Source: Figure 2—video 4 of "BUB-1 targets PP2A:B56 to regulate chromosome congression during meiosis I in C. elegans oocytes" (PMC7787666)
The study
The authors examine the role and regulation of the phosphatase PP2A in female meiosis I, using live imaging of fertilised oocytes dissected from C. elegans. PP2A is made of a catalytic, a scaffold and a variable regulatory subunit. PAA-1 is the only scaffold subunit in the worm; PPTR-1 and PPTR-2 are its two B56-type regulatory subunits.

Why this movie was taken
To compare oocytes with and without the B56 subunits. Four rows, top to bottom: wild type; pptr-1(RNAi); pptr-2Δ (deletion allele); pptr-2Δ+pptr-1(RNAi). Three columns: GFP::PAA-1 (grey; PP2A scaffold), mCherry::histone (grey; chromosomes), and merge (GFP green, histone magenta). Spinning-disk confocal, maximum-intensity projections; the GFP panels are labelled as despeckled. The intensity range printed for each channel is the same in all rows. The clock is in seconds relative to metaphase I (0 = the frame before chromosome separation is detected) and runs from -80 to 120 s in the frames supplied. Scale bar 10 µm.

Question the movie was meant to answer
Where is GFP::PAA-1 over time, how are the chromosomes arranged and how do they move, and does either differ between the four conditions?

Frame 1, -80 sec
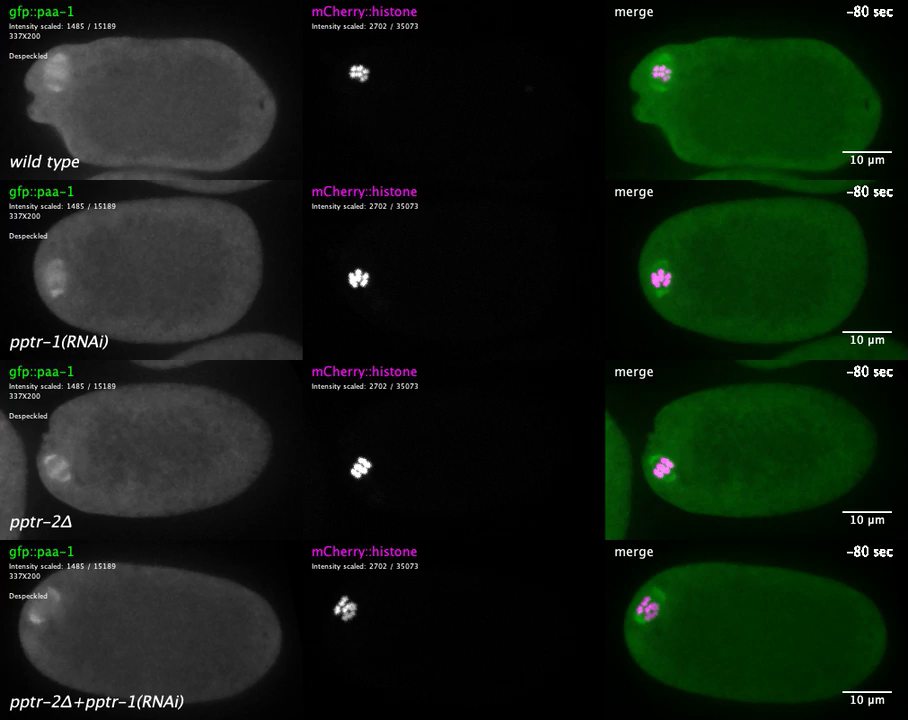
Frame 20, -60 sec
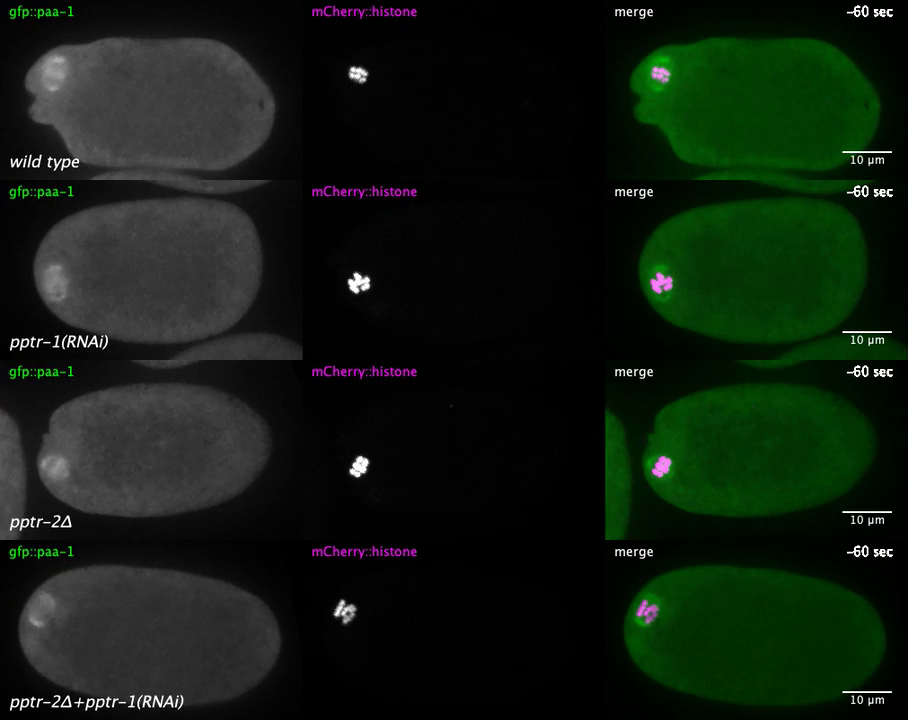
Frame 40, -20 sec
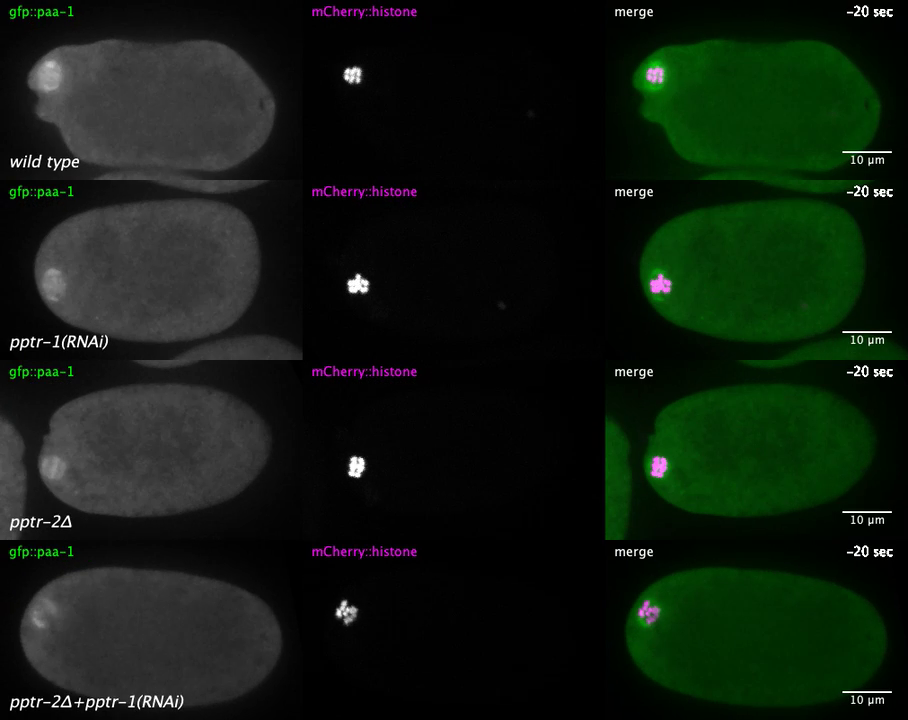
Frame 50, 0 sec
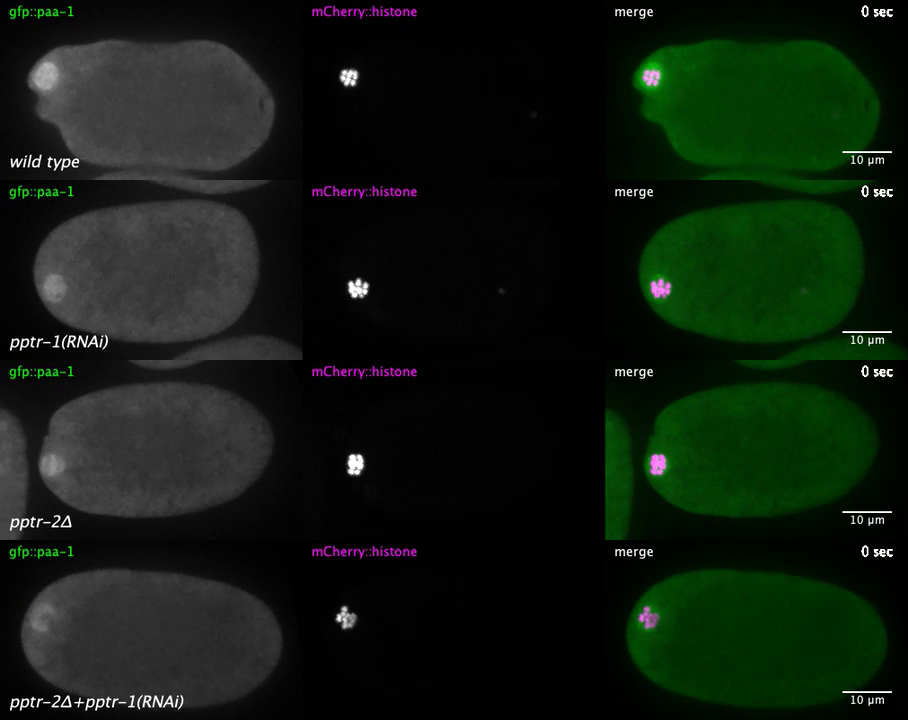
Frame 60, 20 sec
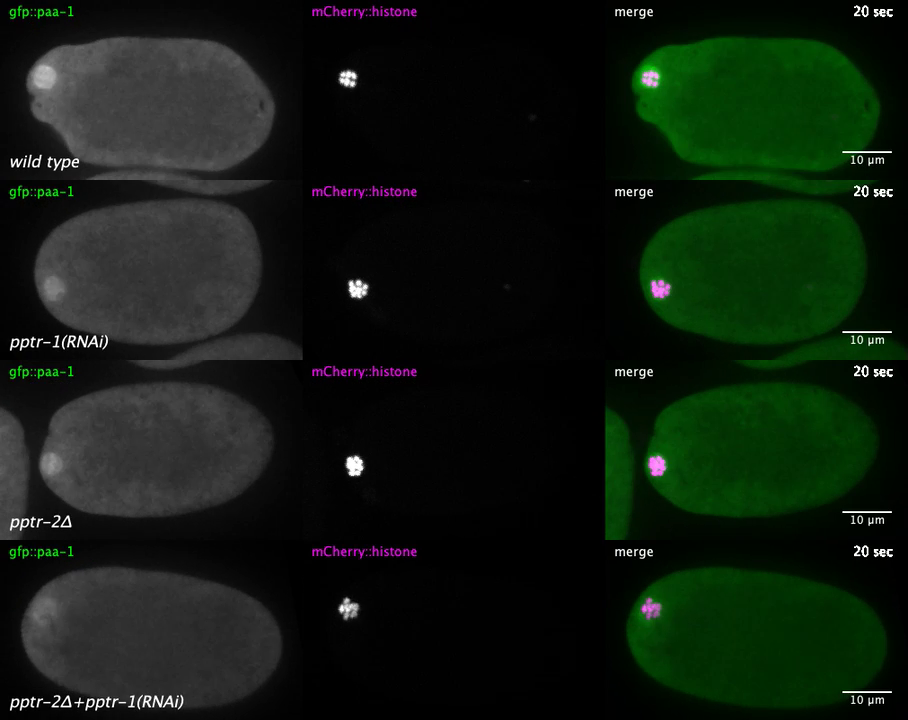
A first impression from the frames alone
The midbivalent PAA-1 band seems to persist in place and become the pool between the parting homologues. Seen: in pptr-2Δ the band lies across the bivalents from -80 s, outlasts the pole bands, sharpens at 80 s and lies between the opening columns at 120 s. Wild type and pptr-1(RNAi) also end with PAA-1 in the gap. Known: ring-complex proteins stay between separating homologues in worm oocytes. Inference: PP2A may be inherited from the midbivalent by the central spindle rather than newly recruited, and could act there on microtubule regulators or on ring disassembly.

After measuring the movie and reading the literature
Phosphatase band stays between homologues as they part
In worm eggs, the PP2A phosphatase that sits between paired chromosomes before they divide is still in the gap when they separate, as the source paper already shows; these movies cannot tell whether it is the same molecules.

What cannot be settled comes first: no photobleaching, photoconversion or ring marker accompanies PAA-1 here, so whether PP2A molecules are inherited by the central spindle is untested. Measurements in wild type lean, if anything, against pure carry-over.

What is seen is sound. In worm oocytes the paired homologues are joined across a midbivalent zone. In the one pptr-2Δ oocyte, PAA-1 forms a band there at all 11 time points and ends between the parting homologues. Its height and its amount in a midplane slab barely change (2.31 to 2.51 times cytoplasm; 223-253), while poles and flanks empty, so contrast rises from 0.31-0.49 to 0.87. pptr-1(RNAi) and wild type also end with PAA-1 in the gap, but their bands cannot be followed clearly through metaphase; the continuous sequence is therefore 1 of 4 oocytes in this movie. The double-depleted oocyte has none.

The sequence repeats in 5 of 5 control oocytes in other movies: three PAA-1, one PPTR-1 and one PPTR-2. It is missing in bub-1(RNAi) and, before anaphase, in BUB-1 L282A,V285A. That mutant keeps a faint gap excess of 0.14-0.25 at 100-180 s, against 1.3-1.5 in its wild-type partner at 100-120 s.

The best explanation is that PP2A:B56 stays bound to BUB-1 on ring material left behind as homologues part. Ring stretching into rods with BUB-1 in their core, then loss, was described in PMC6679583, and release and disassembly in PMC6138424. Co-residence of PP2A on those rods is inferred. Carry-over is weakened by the slab measure: it rises in 5 of 5 controls (for example PAA-1 138 to 285, PPTR-1 604 to 812, PPTR-2 263 to 518), as added loading, pole or kinetochore transfer, or spindle rotation and shortening would give. Only the B56 single-depletion oocytes stay near flat.

The source paper reports this already. Its text states the move to the central spindle; Fig 2D prints these oocytes; Fig 2 supplement 3 plots the continuing central B56 peak; Fig 3E shows the band and gap and their loss without BUB-1; Fig 4H treats midbivalent and central spindle as one pool; Figs 6 and 7 extend it to further BUB-1 mutants. Fig 2 supplement 1 warns that projections mix midbivalent and kinetochore PAA-1. The suggested action on microtubule regulators or ring disassembly has no evidence in this movie. Only an unanswered mechanistic detail remains, so interest is low.

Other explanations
1) Exchange on, or added loading to, a persistent scaffold. For: the midplane slab excess rises around anaphase in 5 of 5 controls outside this movie: PAA-1 267 -> 412, 138 -> 285, 365 -> 461; PPTR-1 604 -> 812; PPTR-2 263 -> 518. Against: flat in pptr-2Δ (223-253) and nearly so in pptr-1(RNAi) (200-246). Rotation, spindle shortening and projection can also raise it, and the paper's averaged spindle totals for PPTR-1 and PPTR-2 mostly fall. About 50%; overlaps with the main reading.
2) Pole or kinetochore pools move into the gap. For: poles fade as the slab rises in the controls, and BUB-1 leaves kinetochores as it concentrates in rods (PMC6679583). Against: no moving signal visible at 20 s steps, and no slab gain in pptr-2Δ. About 15% as the main source.
3) Projection or chromosome-exclusion artefact. Against: gap signal is 2.3-6x cytoplasm, and the same geometry gives no comparable band in bub-1(RNAi), L282A,V285A or the double. Under 3%.
4) A BUB-1-motif-independent central-spindle pool. For: the faint L282A,V285A gap excess. Against: it is about 15% of the wild-type contrast (0.21-0.22 versus 1.3-1.5 at 100-120 s) and may be spill-over from chromosome signal. Under 10% as the main pool.

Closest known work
PMC7787666 (source, opened): same pattern and same movie; carry-over versus reloading not tested in what I read.
PMC6679583 (opened in part): nearest independent paper; midbivalent rings stretch into central-spindle rods, and BUB-1 and SUMO stay and vanish by late anaphase. Same place and timing for the PP2A receptor; PP2A itself not the subject.
PMC6138424 (opened in part): ring complexes are released at anaphase onset and disassemble under SUMO/ULP-1 control; no PP2A claim in the passages read.
PMC10156168 (opened in part): BUB-1 recruits PLK-1 to the midbivalent; PLK-1 later in the central spindle.
Left as new: only the untested question of whether PP2A molecules are inherited or reloaded. Six searches surfaced no photobleaching of PP2A in this setting.

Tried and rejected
My earlier ideas that PAA-1 totals do not rise before falling, and that only PPTR-2 shows added loading, are withdrawn: the thresholded total in Fig 2 video 1 goes 646 -> 762 by 0 s before falling, and the slab rises for PPTR-1 as well.
Histone-only axis: misassigned the axis in several metaphase frames, and its printout was truncated. Band-maximising axis from GFP: biased, rejected.
Peak-following contrast gave spurious 0.28-0.95 values in L282A,V285A because it followed an off-centre chromosome peak; the fixed-midplane measure replaces it, but when chromosome sets or gap drift off the centroid it underestimates.
The slab also catches kinetochore and spindle signal. Its axes are by eye, tested at +/-15 degrees for contrast only. Display saturation in Fig 2 video 1 (up to 51 px), Fig 4 video 3 wild type (39 px), PPTR-1 (22 px) and PPTR-2 (26 px) makes their high values lower bounds.
Both rows of Fig 3 video 3 are printed 'wild type'; the lower was taken as bub-1(RNAi) from the file title and phenotype.

